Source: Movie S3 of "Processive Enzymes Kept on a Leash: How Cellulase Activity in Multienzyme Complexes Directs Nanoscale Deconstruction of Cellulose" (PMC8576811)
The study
The authors use real-time atomic force microscopy (AFM) to follow, at the nanoscale, how different cellulase systems act on single cellulose fibers. They compare enzymes held together on a scaffold protein (the cellulosome of Clostridium thermocellum), the same enzymes after disassembly, and the naturally separate, freely dispersed cellulases of the fungus Trichoderma reesei.

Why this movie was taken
It belongs to the part on dispersed cellulases. No cells are filmed. A single fiber (a bundle of microfibrils) of bacterial cellulose (Acetobacter xylinum), released by ultrasonication, lies on flat graphite in liquid with the T. reesei cellulase mixture. There is one panel, an AFM height image. Colour is height, not fluorescence: dark blue is low, through orange to white for high; the colour bar is labelled 16 nm. Scale bar 100 nm. The printed clock runs from 00:00:00 to 01:55:00, most likely hours:minutes:seconds. The scanning tip can itself disturb loose material.

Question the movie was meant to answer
Does the fiber's height, width or shape change over time with dispersed cellulases present, and if so where and in what manner?

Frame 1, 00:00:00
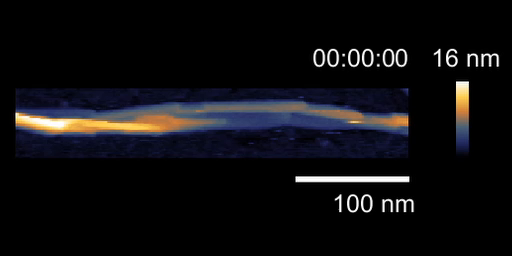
The substrate is a bundle of cellulose microfibrils, in which Acetobacter packs β-1,4-glucan chains into crystals through hydrogen bonds and stacking, leaving few chains exposed to enzymes. Trichoderma reesei attacks such material with separate, freely diffusing cellulases. From other work, endoglucanases cut chains internally, mostly where order is poor, while the cellobiohydrolases Cel7A and Cel6A thread a chain end into a tunnel and move along it, releasing cellobiose from the reducing and non-reducing ends respectively. Because each enzyme binds and leaves independently, attack could be spread along the surface, thinning the fiber gradually, or be focused at defects and ends. The experiment tests which by following height, width and shape over nearly two hours.

At the clock's start the fiber is continuous across the roughly 350 nm imaged, but its microfibrils are unevenly stacked. One end is a tall ridge, near the top of the 16 nm scale. Toward the middle the bundle broadens and flattens into a narrow ridge of intermediate height beside a lower strip only a few nanometres high, then narrows again at the far end. This probably reflects a twisted or partly splayed bundle, perhaps loosened by ultrasonication; one frame cannot show that enzymes caused it. No individual cellulase can be identified.

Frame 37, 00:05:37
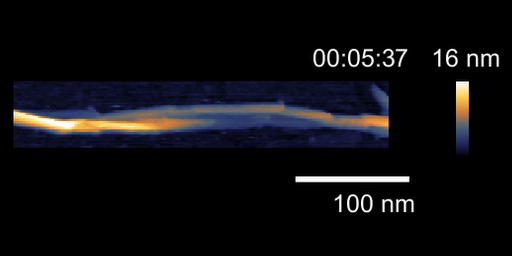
The dispersed cellulases have left nearly all of the bundle as it was in these five and a half minutes, with one candidate for early loss. The tall ridge, the narrower middle ridge and the low strip beside it keep their heights and order, and the abrupt steps along the narrower ridge, possibly microfibril ends, neither recede nor disappear. Only the raised shoulder beside the tapering end of the tall ridge falls, from a steady 8 nm through 00:04:47 to about 7 nm at 00:05:37. A thin patch of loosely held chains may be coming off, but the scan changes at the same moment, so the drop must persist to count.

The enzymes need not be idle elsewhere. In other work, Cel7A moves at about 3 nm per second, yet only one bound molecule in ten moves at all, for about 39 nm on average (PMC8390518). One run removes a single chain, so losses scattered along the fiber would stay hidden on this height scale.

By 00:05:37 the landmarks lie closer together along the whole fiber, more likely a changed scan than shortening cellulose. The low strand beside the far end was already partly visible at the border, so it is probably a neighbouring or branching microfibril, not one newly peeled off.

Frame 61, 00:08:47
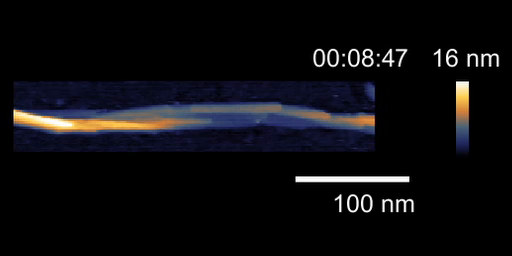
The fiber still resists bulk attack: over these three minutes the tall ridge, the middle ridge and the far-end ridge keep their heights and arrangement, and the step ends along the middle ridge stay in place.

The lasting change is at the shoulder beside the tapering end of the tall ridge. It is down to between 6 and 7 nm by 00:06:25 and stays there through 00:08:47, after standing at 8 nm for the first scans. Since the neighbouring ridges do not sink with it, a general height offset is unlikely. Cellulases probably removed a thin, loosely packed patch of chains, although the tip could have swept it away. The low strip beside the middle ridge keeps its height of about 3 nm and its outer edge, so exposure alone has not made it vulnerable yet.

Small raised specks come and go on the graphite and fiber, including one on the low strip at 00:08:47. They could be enzymes binding briefly, loose fragments or scan noise, and none can be followed as a moving cellulase. The neighbouring microfibril is mostly cropped out as the imaged area narrows, rather than digested.

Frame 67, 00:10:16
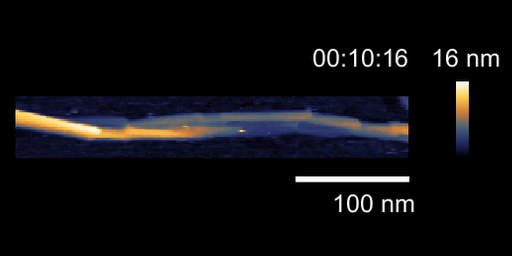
The clearest candidate for localized cellulose loss so far lies just beyond the tall ridge's inner end. Over roughly 20 nm the bundle has become narrower and slightly lower on one flank, losing about a tenth of its cross-section, and it meets the next stretch of ridge at an abrupt step. A faint edge at this spot at 00:08:47 suggests an existing microfibril end or defect, where cellobiohydrolases could start on exposed chain ends and endoglucanases could make new ones. A surface microfibril nudged aside by the tip, or a small scan offset, could look similar, since the opposite edge also shifts a little; only persistence will separate these.

Elsewhere the bundle holds. The ridge beyond the step keeps its height, and the middle ridge's steps stay in place as the view shifts to show more of the tall end. The low strip keeps its height and edge too. The tall specks on it and on the ridge are too brief to call enzymes.

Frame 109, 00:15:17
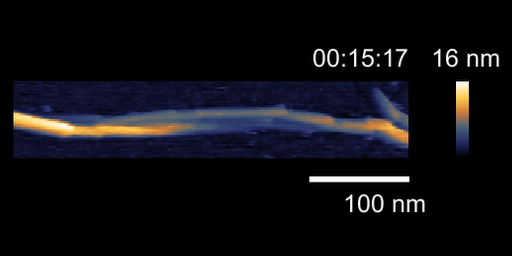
The dispersed cellulases have still not visibly consumed the bundle. The abrupt inner end of the tall ridge neither retreats nor blunts across these five minutes, as directional stripping of that stack from its end would require. The narrowed stretch just beyond it persists, which argues against a chance scan offset, but it has not lengthened or clearly deepened. It is now more likely a stable microfibril end or fold than an advancing erosion front, though a small early loss remains possible. The middle ridge reads slightly lower at times, but no more than it varies between scans.

The shifted view shows the neighbouring microfibril converging on the fiber where the far end bends, supporting a branch or crossing strand. Bends and junctions may contain less ordered chains that endoglucanases can cut, but no cut is visible. Known landmarks keep their spacing in the image although the scale bar is shorter, so no stretching should be inferred.

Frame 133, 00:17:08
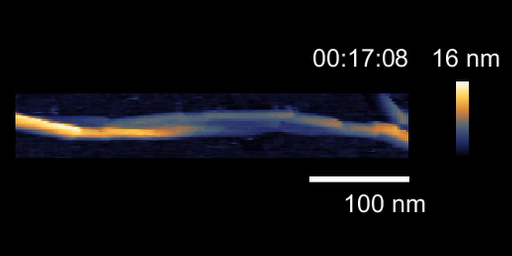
The bundle's exposed ends hold their positions through this interval. The inner end of the tall ridge and both step ends along the narrower ridge shift by the same amount as the view drifts, so their spacing is unchanged. Cellobiohydrolases stripping a whole microfibril from its end should have shortened one segment relative to the others.

No flank shows measurable loss either. The thin strip beside the middle ridge has a slightly indented outer edge near its far end, but the indentation was already there at 00:14:35 and does not deepen in these two minutes. The stretch between the outer step and the far bend stays close to 7 nm high, and the middle ridge fluctuates between scans without a trend. Two minutes may simply be too short: if chains are leaving one at a time from scattered sites, many runs are needed before a flank retreats by a nanometre. A loose microfibril lying along that indented edge remains a plausible place for attack, since its chains have fewer neighbours holding them.

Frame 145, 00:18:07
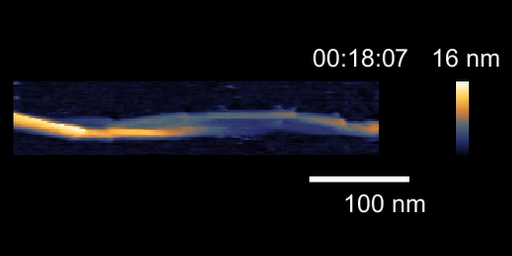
The bundle again resists visible digestion over this minute. The inner end of the tall ridge and the two step ends along the narrower ridge keep their spacing to within a few nanometres, so no microfibril is being measurably shortened. The stretch beyond the outer step has not sunk, and the indentation in the low strip has not clearly deepened.

A small bump, roughly 10 nm across, stands on the flank of the narrower ridge just before its outer step at 00:17:43 and again at 00:18:07. Bumps have come and gone at this step since the early scans, so it looks like a recurring feature of that end: perhaps a frayed microfibril tip that moves under the scanning tip, or a site where cellulases bind repeatedly. Its slight apparent shift relative to the step is too small to call processive movement. A taller speck on the low strip at 00:17:43 is gone by 00:18:07, leaving no pit. The far bend and neighbouring microfibril are cropped out, not degraded.

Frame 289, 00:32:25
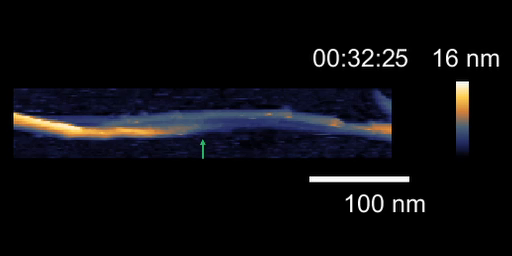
The dispersed cellulases now strip the outer flank of the low strip in sequence, from near the outer step toward the tall ridge. The strip's edge moves inward about 30 to 35 nm before the outer step by roughly 00:18 to 00:21, and another 30 nm nearer the tall ridge by about 00:25, a front of roughly 4 nm per minute. At 00:20:58 a small fray stands off the edge at the retreating place. Midway along the strip the bundle ends up 5 to 6 nm narrower, and the change lasts. This directed loss fits an outermost microfibril being shortened from its end by cellobiohydrolases, with endoglucanases perhaps supplying chain ends.

The middle ridge also sinks by nearly a nanometre, and the cross-section of the middle bundle falls by about a fifth, while the tall ridge loses only a few per cent, so a general height offset is unlikely. The tall ridge's inner end and the outer step keep their spacing, so other microfibrils thin without shortening. The tip could still have moved a loosened microfibril.

From 00:29:00 the authors point an arrow at the next stretch of flank, beside the tapering end of the taller ridge, which changes only slightly by 00:32:25.

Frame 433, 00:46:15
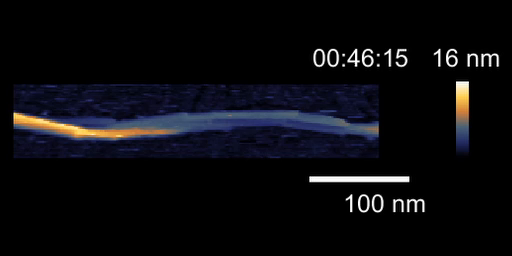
The dispersed cellulases shorten one surface microfibril along the bundle's outer flank. Between 00:32:25 and 00:35:15 the flank beside the taper steps inward by 1 to 2 nm, beginning at the thin end and reaching about 70 nm toward the tall ridge, and the authors slide their arrow along the same path. Once gone, the layer does not return. That is about 0.4 nm per second, slower than the 3 nm per second of a single Cel7A (PMC8390518), as expected if a microfibril of several chains needs many enzyme runs. Probably cellobiohydrolases attack its end in relays; which end is unknown. As the front passes, a 40 to 50 nm length of the crest also loses about a nanometre.

Elsewhere the loss is broader. The taper falls by nearly a quarter in cross-section and the strip beside the middle ridge narrows by another 2 to 3 nm. Even the tall ridge narrows, losing about a sixth of its cross-section, mostly after 00:42.

Small protrusions stand off the strip's edge from about 00:34 to 00:39, then mostly vanish. They may be frayed chains, fragments or bound protein. Both step ends keep their spacing, so the microfibrils ending there are not shortened.

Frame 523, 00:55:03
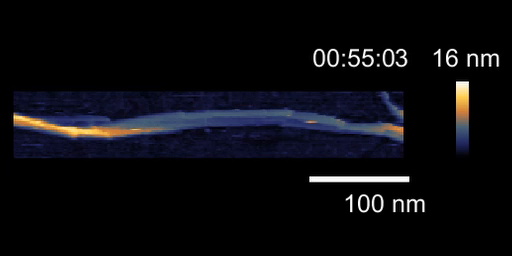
The dispersed cellulases keep thinning the bundle, now mainly at the tall ridge and the taper. The tall ridge becomes narrower by 2 to 3 nm and loses about a fifth of its cross-section, mostly by 00:52, and stays reduced. The neighbouring stretch just past its bend hardly changes, so a change of tip or height offset is unlikely. Cellulases are probably peeling the ridge's sloping flank, so even the thickest stack is not spared.

The taper loses about a seventh of its cross-section, and its outer flank recedes by another 1 to 2 nm, again next to the thin end. The outer half of the low strip keeps its width, so attack has moved toward the thicker stack and continues the earlier retreat. The outer step and the stepped shoulder before the far bend stay the same distance apart, so the microfibrils ending there are still not shortened.

The low strand flanking the tall ridge ends at the same notch it has shown since the first scans. A tall speck beyond the outer step appears at 00:53:20 and again nearby at 00:55:03, possibly bound protein or a fragment. The neighbouring microfibril returns as the view widens, still meeting the fiber's far end.

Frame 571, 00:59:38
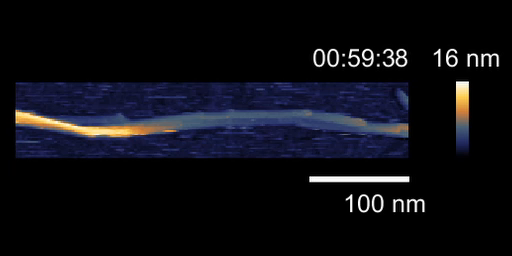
The dispersed cellulases continue to remove cellulose from the taper. In these four and a half minutes its cross-section falls by about 15 per cent and its outer flank draws inward by roughly 2 to 3 nm over the 40 nm nearest the tall ridge, while the outer low strip barely narrows. The edge loss has therefore worked its way toward the stack, which fits cellobiohydrolases shortening further surface microfibrils from the thin end, though sideways peeling would give a similar edge.

The tall ridge reads higher at 00:59:38, but the background graphite is also raised and noisier, so this is a height-baseline or tip change and not repair. Its cross-section stays about a third below its starting value. The low strip's weaker contrast with the middle ridge has the same cause.

The low strand beside the tall ridge still ends near the same notch, without measurable retreat. A small protrusion stands at its end around 00:56:13 and again at 00:59:38, perhaps a frayed tip or bound protein. Tall specks appear beyond the outer step, then before it, then near the taper. They form no continuous track. The outer step and the shoulder beyond it also hold their spacing.

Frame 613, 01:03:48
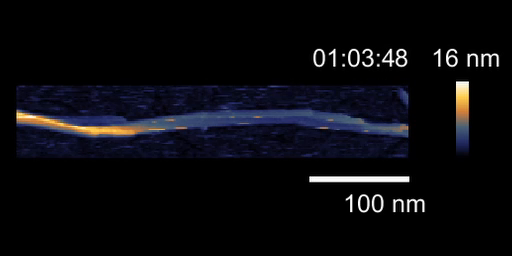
The dispersed cellulases leave the bundle's framework intact but still thin it. The taper loses roughly another eighth of its cross-section in four minutes, by lowering more than by narrowing, since its outer flank no longer moves. The low strand beside the tall ridge ends at the same notch, and its distance to the outer step is unchanged within a few nanometres, so neither end is being measurably stripped. The small protrusion at the strand's end is gone by 01:03:48 without the strand retreating, which favours bound protein or a loose fray over a digesting end.

Rows of short, tall specks appear along the taper and the middle ridge's edges at 01:00:12, 01:00:48, 01:01:57 and 01:03:48, nearly absent at 01:01:22 and 01:02:31. They are much taller on the fiber than any flecks on graphite, so they could be enzymes or loosened chains caught by the tip, but tip instability at steep edges would look similar. They leave no pits.

The low strip is again distinct from the middle ridge as the background darkens, supporting a baseline change at 00:59:38. The tall ridge reads slightly lower than at that scan, no more than the baseline shift explains.

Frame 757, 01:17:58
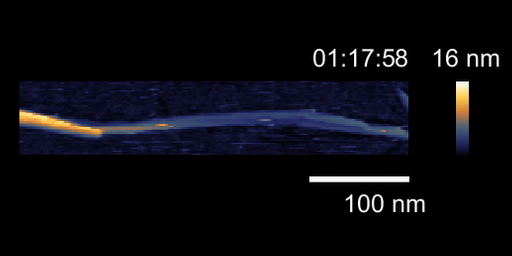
The bundle now loses cellulose in a localized, ordered step. Beyond the bend in the tall ridge, the outer flank goes first, at about 01:05:35 to 01:06:09. The high crest meanwhile recedes some 20 to 25 nm toward the bend until 01:07:17, and by 01:08:04 what remained over about 30 nm has dropped from near 12 nm to 8 or 9 nm. A continuous ridge has become a high stack with an abrupt end. That new end then keeps its distance of about 210 nm to the outer step, so the retreat stops at the bend.

Loss there does not stop. By 01:17:58 this stretch is down to about 7 nm and keeps less than half of its cross-section, and the taper beyond it loses a quarter or more. The low strand flanking the tall ridge sinks steadily and is gone by about 01:16, erasing the notch at its end. The remaining stack holds its height near 12 nm, which argues against a height offset.

Probably cellobiohydrolases shortened the top layers of this stretch, perhaps from breaks that endoglucanases made, and stopped where packing changes at the bend. Tip removal of a weakened layer, or local untwisting, fits the quick drop too.

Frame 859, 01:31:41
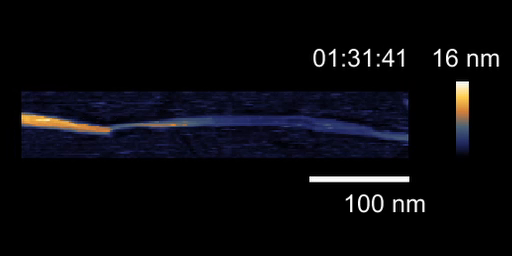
The dispersed cellulases have thinned the bundle further, and the loss now concentrates where the tall stack ends. Until 01:22:48 the link beyond that end changes little. No scan follows for four minutes, and at 01:26:59 its first 20 to 30 nm are already 1 to 2 nm lower and shrunk to a thin connecting strand, which sinks about another nanometre by 01:31:41. A narrow, taller remnant survives farther along, so the loss is a local neck. Probably the step created earlier exposed chains there, giving endoglucanases and cellobiohydrolases more access, but how the neck formed went unseen.

The middle and far-end microfibrils also become narrower and lower, and the outer step loses its corner, consistent with surface peeling from several flanks. The tall stack keeps most of its height and its blunt end, so it still resists attack better than its neighbours.

The bundle's arch is also flatter after the same gap, so thinned microfibrils may have relaxed, untwisted or been moved by the tip, contributing to the apparent loss. The fiber remains continuous.

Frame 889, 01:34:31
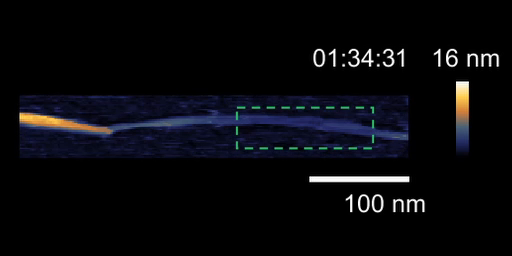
The dispersed cellulases now appear to be taking cellulose off the top of the already thinned stretch, not cutting a bundle end back. The narrow, taller remnant beyond the neck loses perhaps a couple of nanometres in height, breaking up from about 01:32:49 and merging into the lower strand by 01:33:57. The body of the tall stack stays high, which argues against a simple height offset. Cellobiohydrolases probably stripped the last exposed layers of this remnant, although its loosened chains could also have been swept aside by the tip.

The middle and far microfibrils, which the authors box from 01:33:57, read slightly lower but keep most of their width. This could be the start of peeling across a broad, flat surface, but the drop is close to scan variation and must persist. The far end remains higher, and the fiber is unbroken.

The tall stack's end holds its place, but its last 10 to 15 nm read about a nanometre lower, perhaps the first thinning of this blunt end from the top. A bright streak there at 01:32:49 is gone in the next scan, leaving no pit.

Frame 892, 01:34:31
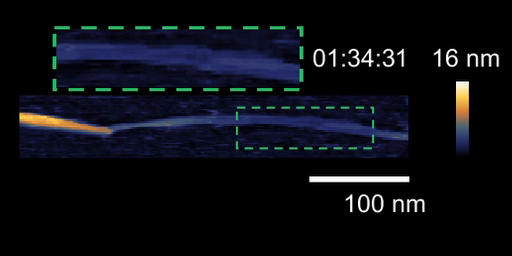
The cellulose does not change here: the clock stays at 01:34:31 and the same scan is held while the authors enlarge the boxed stretch, so no enzyme action can be read from this interval.

The enlargement does clarify what the cellulases have left. The middle and far microfibrils form a continuous ribbon only a few nanometres high and roughly 10 nm wide (broadened somewhat by the tip), with no gap or pit. Partway along, the ribbon shifts sideways and becomes slightly higher, about 210 nm from the tall stack's end, where the outer step has stood throughout. It is probably the remnant of that step, where staggered microfibrils overlap. Its survival while the ribbon thinned favours peeling from top and flanks over stripping of a microfibril from its end. Few crystalline layers probably remain, so further peeling should now show as a large fractional height loss, but whether the latest drop persists is still open.

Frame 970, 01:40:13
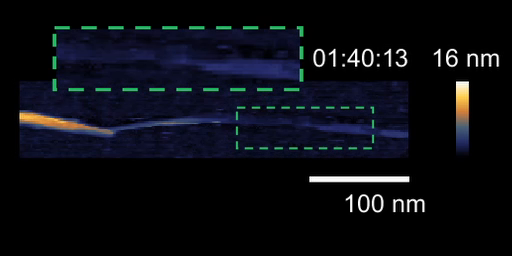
The dispersed cellulases now appear to be removing nearly the last layers of the middle microfibrils, by thinning rather than shortening. The ribbon changes little until about 01:37, narrows and fades unevenly through 01:39:05, then by 01:40:13 a stretch of roughly 80 nm lies almost level with the graphite. The body of the tall stack stays high, so a height offset cannot explain most of the loss. The stretch sinks along its length with no clear advancing end. One Cel7A run averages about 39 nm at 3 nm per second (PMC8390518), so many overlapping runs between scans could look like even lowering. The last step may also be a weakened remnant carried off by the tip. The far segment's end at the step holds its position, and a faint trace still bridges the gap.

The connecting strand behaves differently. Its upper layer, about 1 nm thick, recedes from the side facing the tall stack, by roughly 20 nm away from the stack in these six minutes, leaving a thinner strand behind. This is a moving end, as expected when a microfibril layer is stripped directionally, and it heads away from the tall ridge.

The stack's last 30 nm also lower by about a nanometre, while its end stays put.

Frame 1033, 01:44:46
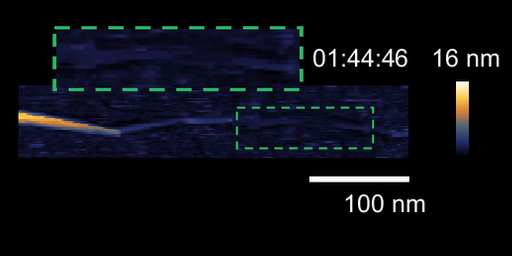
The dispersed cellulases now appear to have worn down the far segment too, again by thinning rather than shortening. That segment still stands about 2 nm clear of the graphite at 01:42:29, loses much of that by 01:43:05, and is only a faint trace by 01:44:46. Its end at the outer step shifts by just a few nanometres before the whole length sinks. The long-lived step therefore disappears because the layers forming it are lost, which fits a remnant only a few layers thick. A second low stretch has opened between this segment and the piece at the fiber's far end. The tall stack stays high, so a height offset is unlikely, though a noisier background hides the faintest cellulose and a complete break remains unproven.

A small bump stands near the step at 01:43:05, as the segment fades. It may be bound protein or a fraying end, but the tip could also have moved loosened chains.

The connecting strand keeps its roughly 110 nm length, yet its upper layer is stripped farther from the stack side: the layer's end moves about another 20 nm away from the stack in four and a half minutes, leaving a strand about 2 nm high behind it.

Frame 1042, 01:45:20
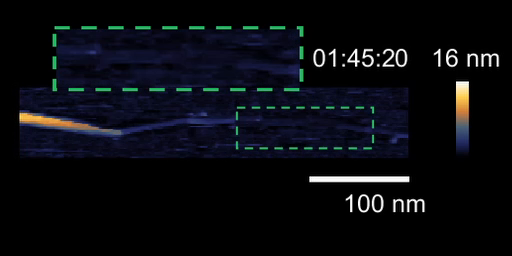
The dispersed cellulases cause no measurable new loss in this half minute. The thinned far segment remains almost level with the graphite, with only faint traces in the boxed stretch. Its disappearance therefore persists for another scan, which favours real removal of cellulose over one poor scan. A low piece still stands at the fiber's far end, so loss is not complete along the whole length.

The connecting strand keeps its height, and the retreating end of its upper layer stays within a couple of nanometres of where it was. A small protrusion appears on the strand's flank near its bend, close to that end, possibly bound protein, a loosened chain or scan noise.

The tall stack ends in the same place, and its last 20 to 30 nm keep the height of 6 to 7 nm they have had since about 01:38. This resistant part has been thinned from the top without being shortened, and is not losing measurably more now.

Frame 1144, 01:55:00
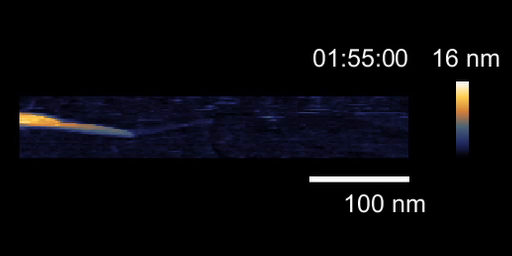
The dispersed cellulases now appear to consume the thin connecting strand and thin the resistant stack further. The strand's outer 30 to 40 nm, beyond its slight bend, is still there at 01:47:02, breaks up by 01:48:45 and is gone by 01:49:53. The remaining roughly 80 nm then keeps its length but fades to a trace at 01:55:00. Quick loss up to the bend, then a pause, suits a weakened piece digested or swept off by the tip better than steady stripping from an end.

The tall stack loses height along its whole imaged length, by about a nanometre or somewhat more, and about a fifth of its cross-section, without its end receding relative to the strand's bend. Surface peeling therefore reaches the thick part as well as its end, and the stack persists because it started with more layers, not because it is untouched.

The far-end piece can no longer be made out from 01:47:02. Overall, the fiber loses height and width unevenly, in places by layers or microfibrils being stripped along their length, probably through many independent enzymes working on exposed surfaces and ends.

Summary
Trichoderma reesei cellulases act as separate, freely diffusing enzymes. From other work, endoglucanases cut poorly ordered chains, while cellobiohydrolases thread chain ends and strip them processively. Here they meet an unevenly stacked bundle of bacterial cellulose microfibrils. In the first 18 minutes only small patches are lost, at a shoulder beside the taper and just past the tall ridge's inner end. From about 00:18 the low strip's outer edge recedes toward the tall ridge, and between 00:32:25 and 00:35:15 a flank microfibril is stripped over about 70 nm in the same direction. Loss goes on through the first hour: the tall ridge narrows after 00:42 and the taper keeps shrinking. Between 01:03:48 and 01:08:04 about 30 nm of crest beyond the bend goes, leaving a blunt stack, and by 01:26:59 a thin strand connects it to the rest. The middle microfibrils sink almost to the graphite by 01:40:13, the far segment by 01:44:46, while the strand's upper layer recedes away from the stack. By 01:55:00 the strand is a trace and the stack is lower. Independent enzymes probably did this, although no enzyme was resolved and the tip may have removed weakened pieces.

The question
Yes: height and width decrease and the outline changes, through peeling of surface layers that is often directional along the fiber. Averaged along most of the fiber, cross-section falls almost linearly, by about 40 per cent in the first hour and 90 per cent by 01:55:00. The middle ridge goes from about 6 nm to background level, and the tall ridge loses roughly two thirds of its cross-section. Some ends recede, while others, such as the outer step, keep their position until their layers vanish. Later work describes thinning and shortening by the same kind of enzyme mixture (PMC13010264). Where and how much are clear, but the cause is not: there is no enzyme-free control, tip removal is possible, the tip broadens widths, and faint residues may hide in the noise.

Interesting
First, total loss ran at a nearly constant rate even as the fiber shrank, slower only in the first 20 minutes. In other work bulk conversion slows as stiffer fibril cores are exposed (PMC13010264). Continued opening of the bundle may have balanced that here. I am fairly sure of the rate for this one fiber. Measure volume per length across many fibers, with enzyme-free scanning and varied doses.

Second, surface layers were stripped in both directions: toward the tall ridge at about 0.4 nm per second after 00:32:25, and away from it at about 4 nm per minute after 01:34:31. Cel7A and Cel6A work from opposite chain ends, or neighbouring microfibrils may run antiparallel. Confidence is moderate for the directions, low for the cause. Label reducing ends and compare purified Cel7A with Cel6A.

Third, the crest retreat after 01:03:48 stopped at the tall ridge's bend and left a blunt end that did not move again. Tighter packing, or thickness alone, could explain this, and untwisting or tip damage fits too. Compare bent and straight stretches, pausing the scan between images.

